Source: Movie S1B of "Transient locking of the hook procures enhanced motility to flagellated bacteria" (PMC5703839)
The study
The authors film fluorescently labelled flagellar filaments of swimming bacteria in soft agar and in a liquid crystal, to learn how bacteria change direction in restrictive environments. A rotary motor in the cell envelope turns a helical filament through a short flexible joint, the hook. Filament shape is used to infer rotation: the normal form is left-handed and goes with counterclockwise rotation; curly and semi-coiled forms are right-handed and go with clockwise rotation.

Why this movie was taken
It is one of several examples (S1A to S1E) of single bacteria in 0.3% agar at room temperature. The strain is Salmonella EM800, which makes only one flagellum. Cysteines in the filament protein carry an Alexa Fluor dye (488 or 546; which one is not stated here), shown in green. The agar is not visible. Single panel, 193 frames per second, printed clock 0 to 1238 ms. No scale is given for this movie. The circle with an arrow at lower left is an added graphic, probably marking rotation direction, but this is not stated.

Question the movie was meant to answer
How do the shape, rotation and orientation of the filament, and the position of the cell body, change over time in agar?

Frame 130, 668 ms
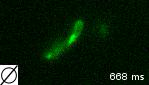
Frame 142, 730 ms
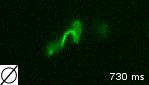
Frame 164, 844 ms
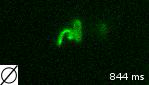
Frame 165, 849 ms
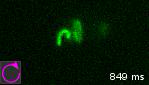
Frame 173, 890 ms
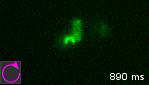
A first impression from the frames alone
A deep filament arch forms and persists well before the clockwise mark. Seen: by 720–730 ms the filament bends into an arch about three times as deep as its earlier waves. It changes little through 808 ms, closes tighter at 849 ms and is replaced by a zigzag by 865 ms. The pause mark stays on until 844 ms. Known: clockwise torque converts filaments to right-handed forms from base to tip, usually while the motor is clearly turning. Inference: the arch may be a polymorphic front stalled between a converted base and a still normal outer part, held by slow or nearly stalled clockwise torque. The reversal would then begin over 100 ms before rotation is obvious. An elastic fold at the hook, or one turn of a large-diameter form seen obliquely, remains possible.

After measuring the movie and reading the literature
Filament folds at its base before visible clockwise rotation
In this one trapped bacterium the inner part of the tail is seen to fold into a deep arch while the cell body turns, before the tail visibly spins clockwise; the paper already explains such swings by a reversed motor and a stiffened joint, but neither that cause nor a stalled change of helix shape can be seen in this movie.

The tests that would decide the cause are missing: handedness either side of the arch, motor direction, and a non-switching strain in agar. What follows is one event in one cell.

A trapped Salmonella cell stops spinning its single filament and about 330 ms later folds its inner part into an arch beside the body. The fold is real: the cavity beneath it rises from about 3 px at frame 138 to 10-10.9 px at 149-158, against earlier medians of 4-5 px, with no spliced or saturated frames. It is not quietly held throughout. It forms at 139-142, is reshaped at 143-148, is nearly static for about 40 ms (149-157), then tightens until a short-pitch zigzag appears at 168.

That reversal starts before the clockwise mark is plausible, and is the authors' own view. Their slashed circle means no filament rotation; their scheme puts the motor switch before this stage; they cite frames 125-150 of this movie for body counter-rotation. I measure a 15-20 degree turn of the body edge, though it registers about two frames after the fold begins. In S2A the filament base curls over while the outer wave stays normal, for 7 frames above threshold before the clockwise sign.

Several results count against treating this as a regular step. The arch repeats in 1 of 5 other movies and 0 of 4 in agar; S1A crosses threshold only as an already coiled form, S1C is a weak test and S1E is blurred. The arch is wider than the paper's bends in liquid crystal, 0.8-1.2 against 0.4 um, and the preceding pause far exceeds its typical 30 ms stop. I therefore put the locked-hook reading at 60% and a passive snag at 20%; E. coli that cannot switch also reorient filaments (PMC7326100).

A polymorphic front stalled at the arch is not shown. No short-pitch segment is resolved before 158, and the legs stand about 11-16 px apart, wider than the zigzag's 10-11.5 px pitch. In S1A and S1C conversion completes within about 40-55 ms under the no-rotation sign, so that sign is a poor clock. The paper argues that junction bends are too weak to drive reorientation. A converted segment hidden over the body cannot be excluded.

Seen: fold, body turn, later zigzag. Untested: early clockwise torque, stiff hook, inner form. Beyond the paper, only the depth and brief hold of one arch remain.

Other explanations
(1) Stalled polymorphic front (first reader), about 15%. For: such junctions bend about 90 degrees (discussed in the paper); the end product is short-pitched; a converted part could hide over the body. Against: before 158 no short-pitch segment is resolved; legs are about 11-16 px apart (1.3-1.9 um; the right-hand peak may be the body), wider than the whole 10-11.5 px zigzag pitch and than the 0.55-0.77 um semi-coiled diameters of Fig. S4; near-static for only about 40 ms; in S1A and S1C, by eye, conversion reaches tight coils within about 40-55 ms while the no-rotation sign still shows.
(2) Passive elastic fold or snag in agar, no early reversal, about 20% (raised, since the arch repeats in 0 of 4 agar movies). For: abrupt stick-slip jumps in the pause; switch-free reorientation exists in cheY-deleted E. coli (PMC7326100). Against: short-pitch form follows within about 150 ms (139 to 168); the body turns with the fold.
(3) One turn of a larger-diameter form seen obliquely, about 5%. Frames 164-166 could be this (legs about 8-10 px apart); 140-157 are too wide and asymmetric.

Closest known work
Nearest: PMC5703839 (source, opened), same event class and same movie; left as new is only the depth and brief hold of one arch. PMC7326100 (opened, passages): non-switching E. coli reorient filaments round jammed bodies with no polymorphic change; many flagella, not single, and no agar pores. PMC13188907 (opened, passages): Pseudomonas filament swings between agar pores with temporary trapping while the body is held; no stalled conversion in the passages read. PMC7522084: abstract only. Kuhn et al. (polymorphic instability and trap escape), cited by the source, was not found and not read.

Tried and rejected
Minimal-path tracing cut across the body and was dropped. Splices, duplicates and saturation ruled out. A kymograph gave no usable wave direction or handedness at the arch. Circle fits are rough, shifting by several pixels with the columns found. Two-segment helix fit not attempted: hidden base, one projection. The cross-movie concavity measure finds the visible S2A hook but cannot separate an arch from a coiled zigzag (S1A) and is insensitive in S1C. Corrected in the first reader's account: 'three times as deep' and 'little change to 808 ms'.

